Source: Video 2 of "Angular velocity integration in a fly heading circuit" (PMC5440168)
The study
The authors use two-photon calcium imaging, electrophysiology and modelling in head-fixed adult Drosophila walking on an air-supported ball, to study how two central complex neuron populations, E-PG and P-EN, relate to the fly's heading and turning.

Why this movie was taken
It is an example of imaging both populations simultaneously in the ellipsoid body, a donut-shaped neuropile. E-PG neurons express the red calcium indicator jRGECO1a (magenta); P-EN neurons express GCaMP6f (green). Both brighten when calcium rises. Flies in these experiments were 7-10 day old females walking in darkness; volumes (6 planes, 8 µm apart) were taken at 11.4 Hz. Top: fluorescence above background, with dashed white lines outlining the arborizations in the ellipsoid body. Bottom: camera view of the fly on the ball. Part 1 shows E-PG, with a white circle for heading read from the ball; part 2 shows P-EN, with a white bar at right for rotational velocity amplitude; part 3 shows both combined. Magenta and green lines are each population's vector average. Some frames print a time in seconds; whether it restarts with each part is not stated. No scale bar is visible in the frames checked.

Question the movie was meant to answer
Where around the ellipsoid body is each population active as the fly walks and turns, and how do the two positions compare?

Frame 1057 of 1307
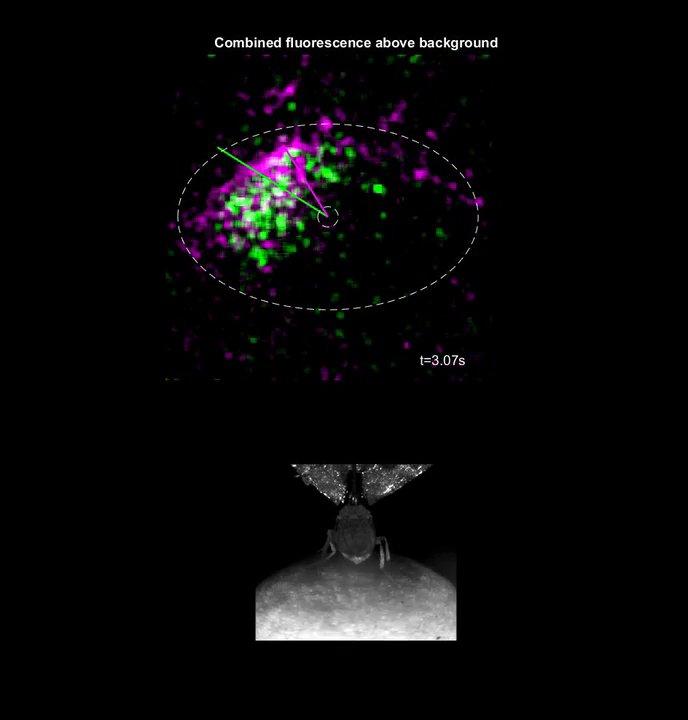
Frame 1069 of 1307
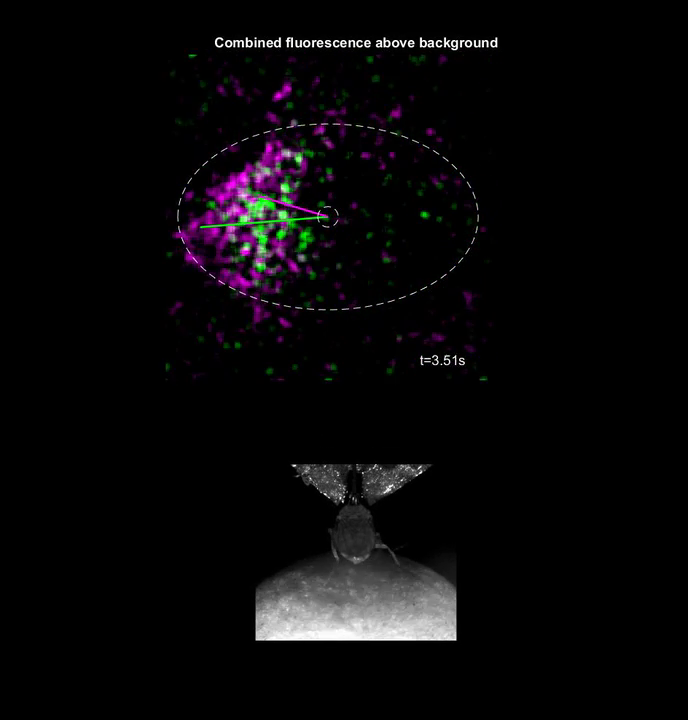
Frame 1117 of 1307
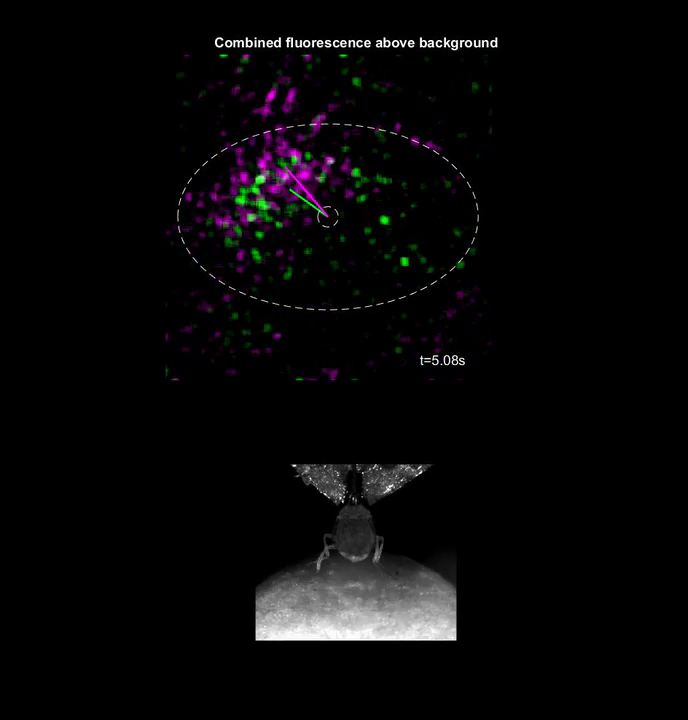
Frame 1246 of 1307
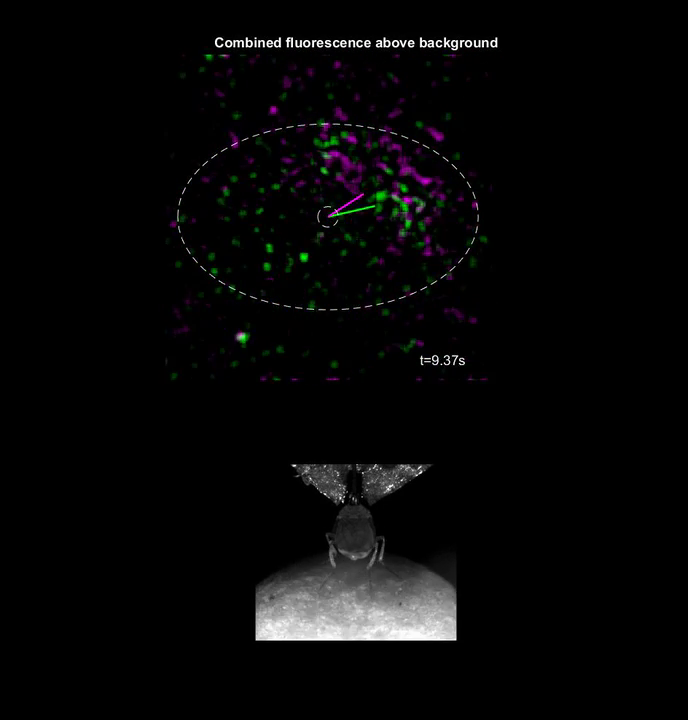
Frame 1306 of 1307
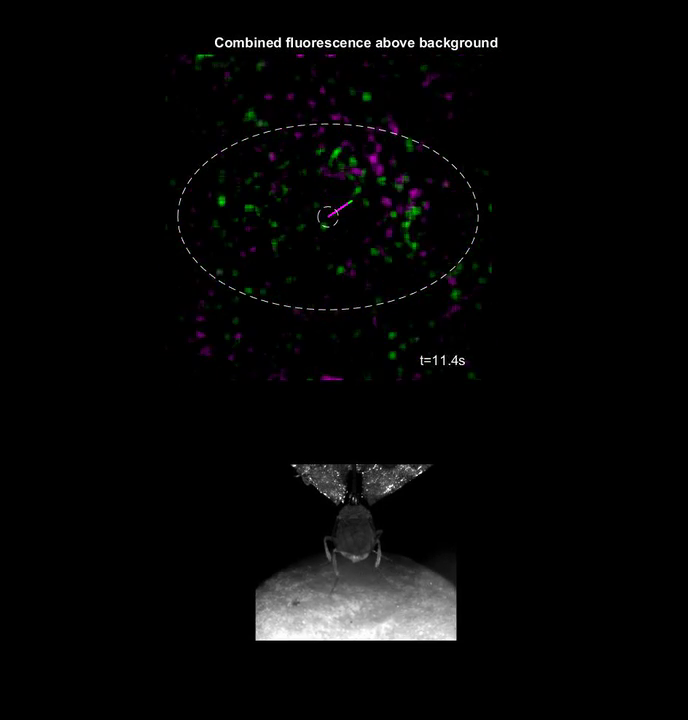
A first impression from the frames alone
P-EN activity splits into patches on both flanks of the E-PG bump when turning stops, so its vector cancels without the activity vanishing. At 7.18 s in the replayed walk P-EN fills mainly one flank (frame 746). At 7.62 s GCaMP6f forms distinct clusters on opposite sides of the ring with the E-PG vector between them, and the P-EN vector is very short although the clusters are bright. At 11.4 s faint P-EN patches again lie on both sides of E-PG, roughly 45° to each side as drawn. P-EN neurons from the left and right bridge are known to project to the ring with opposite shifts. Balanced drive should therefore give two flanking P-EN peaks and a stationary bump. If so, a short P-EN vector does not mean weak P-EN activity, and earlier readings of a 'weak' P-EN from vector length partly confuse cancellation with silence. The 7.62 s clusters are not symmetric about E-PG, so this is a candidate only.

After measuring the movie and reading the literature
P-EN signal fades after turns; split unproven
In one walking fly, the turn-sensing neurons' patch of activity in the brain compass mainly dims and also becomes less focused after turns; the bright patches on both sides of the compass signal at one moment do not amount to a demonstrated two-bump state.

P-EN neurons report turning and send their output to the ring one step left or right of the compass (E-PG) bump. If both sides are equally active in a resting fly, two patches could flank E-PG and their vectors partly cancel. The cause, balance between the sides, cannot be tested here because both carry the same indicator.

At 7.62 s there are separate patches while rotation is near zero, but three of them, at about -68, +33 and +100 degrees from E-PG. Part 3 replays the part 2 volume (correlation 0.90), so this is one event. The 11.4 s case is weak and its peaks move between volumes.

Both flanks exceed the centre in 6 of 29 low-rotation, short-vector volumes, from one fly. A plain noisy single hump predicts 0-3 and a pair at +/-45 degrees 2-9. That count, a small excess of two-peak fits (p=0.02) and an aligned width of 184 degrees speak against a simple single hump. On the other side, the mean aligned profile is highest at its centre, two-peak fits straddle E-PG in 15 of 29, and the alignment-free second harmonic and resultant are higher than a +/-45 pair predicts. No model fitted all six measures, and the width interval (117-233 degrees) spans both. Pairs at +/-60 degrees or more fit badly. My persistence test proved unable to separate the models and is withdrawn.

Shape limits the claim: this fly's 115-degree bumps placed at +/-45 degrees merge into one hump and keep 71% of the vector; full cancellation needs +/-90. So the proposed pair would not be a visible split, nor explain a near-zero vector. From long to very short vectors, length falls 10.2-fold, total signal 4.3-fold and focus 2.2-fold: mostly dimming, with about a third from spreading. The reader's narrower point, that a short vector is not silence, holds at 7.62 s, where 29% of maximum signal remains.

The source paper has the ingredients: weak bumps of similar height on both bridge sides at low speed, equal left and right spiking at zero rotation, weaker ring vector strength, single aligned humps and a model whose left and right populations sum to one hump. Its flat width across speeds in 10 flies is against a general broadening. I find no passage on cancellation. I conclude that the patches are real in the image, a stable split is not shown, and a merged balanced pair remains possible but untested.

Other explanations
Rival A (about 30%): balanced, overlapping left and right P-EN input, at least in some volumes, gives a broad hump around E-PG. For: a simulated +/-45 deg pair predicts 2-9 both-flank volumes (6 seen), width 149-202 deg (184 seen) and flank minus centre -0.23 (-0.23 seen); spiking is equal left and right at zero rotation (Fig 4-supp 1F). Against: own resultant 0.31 and second harmonic 0.069 both exceed its ranges, 0.22-0.29 and -0.01 to 0.05, though bootstrap intervals overlap; the paper finds flat P-EN width with speed in 10 flies. It would be a merged hump, not a visible split, and only lowers the vector by about 29%.
Rival B (about 7%): fixed bright places on the ring. Fixed-position profile predicts held-out low volumes with R2 0.26, E-PG-aligned 0.35; poorly separated because E-PG covers limited positions.
Rival C (about 3%): remnants of the preceding bump. P-EN maxima near 101 and 191 deg already existed at 7.28-7.37 s (58/36, 73/45), before the vector collapsed; likely for the left patch at 7.62 s, not for the right.
Large E-PG alignment error as the cause of broadening: needs 45-60 deg jitter to reach the width and count, but measured P-EN minus E-PG spread is 27 deg, below the 34-61 deg that 45 deg jitter predicts. So this is not a good explanation.

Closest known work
PMC5440168 (opened; source, nearest): same kind of imaging; already has balanced left and right P-EN activity near zero rotation in the bridge and in spiking, weaker ring vector strength, and a model in which offset left and right populations sum to one hump. Left over: only an undecided broadening in one trial.
PMC9477501 (opened, passages only): connectome; P-EN loops have clockwise or counter-clockwise shifts. No resting two-bump imaging in the passages read.
PMC5529380 (opened, passages only): model with clockwise and counter-clockwise rings; not imaging.
PMC6320684 (tried as Green et al. 2017; not available): a likely comparison that I could not read.

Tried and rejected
Withdrawn from my first draft: the persistence argument. Residual correlation was 0.11-0.12 for short vectors and 0.63 for long, but simulations give about 0-0.12 for one-hump and two-hump models alike, so it cannot tell them apart at this signal level. Also withdrawn: E-PG alignment error as the likely cause of broadening.
Rejected: pairs at +/-60 deg or wider as the usual state; dimming alone or cancellation alone as the cause of the short vector. Aligned second harmonic near zero (-0.009, se 0.034) fits +/-45 deg or a weak hump and rules out +/-90 deg.
Low power: an injected +/-75 deg pair was detected in 51% of single volumes. The noise model comes from differences between the same low volumes, so it includes any real change.
Limits: compressed, display-scaled video; every third frame kept; drawn line masked; my ellipse correction (own phase differs from the drawn line by a median 12 deg); cut-offs chosen by me; six related measures from about 9 half-second blocks.

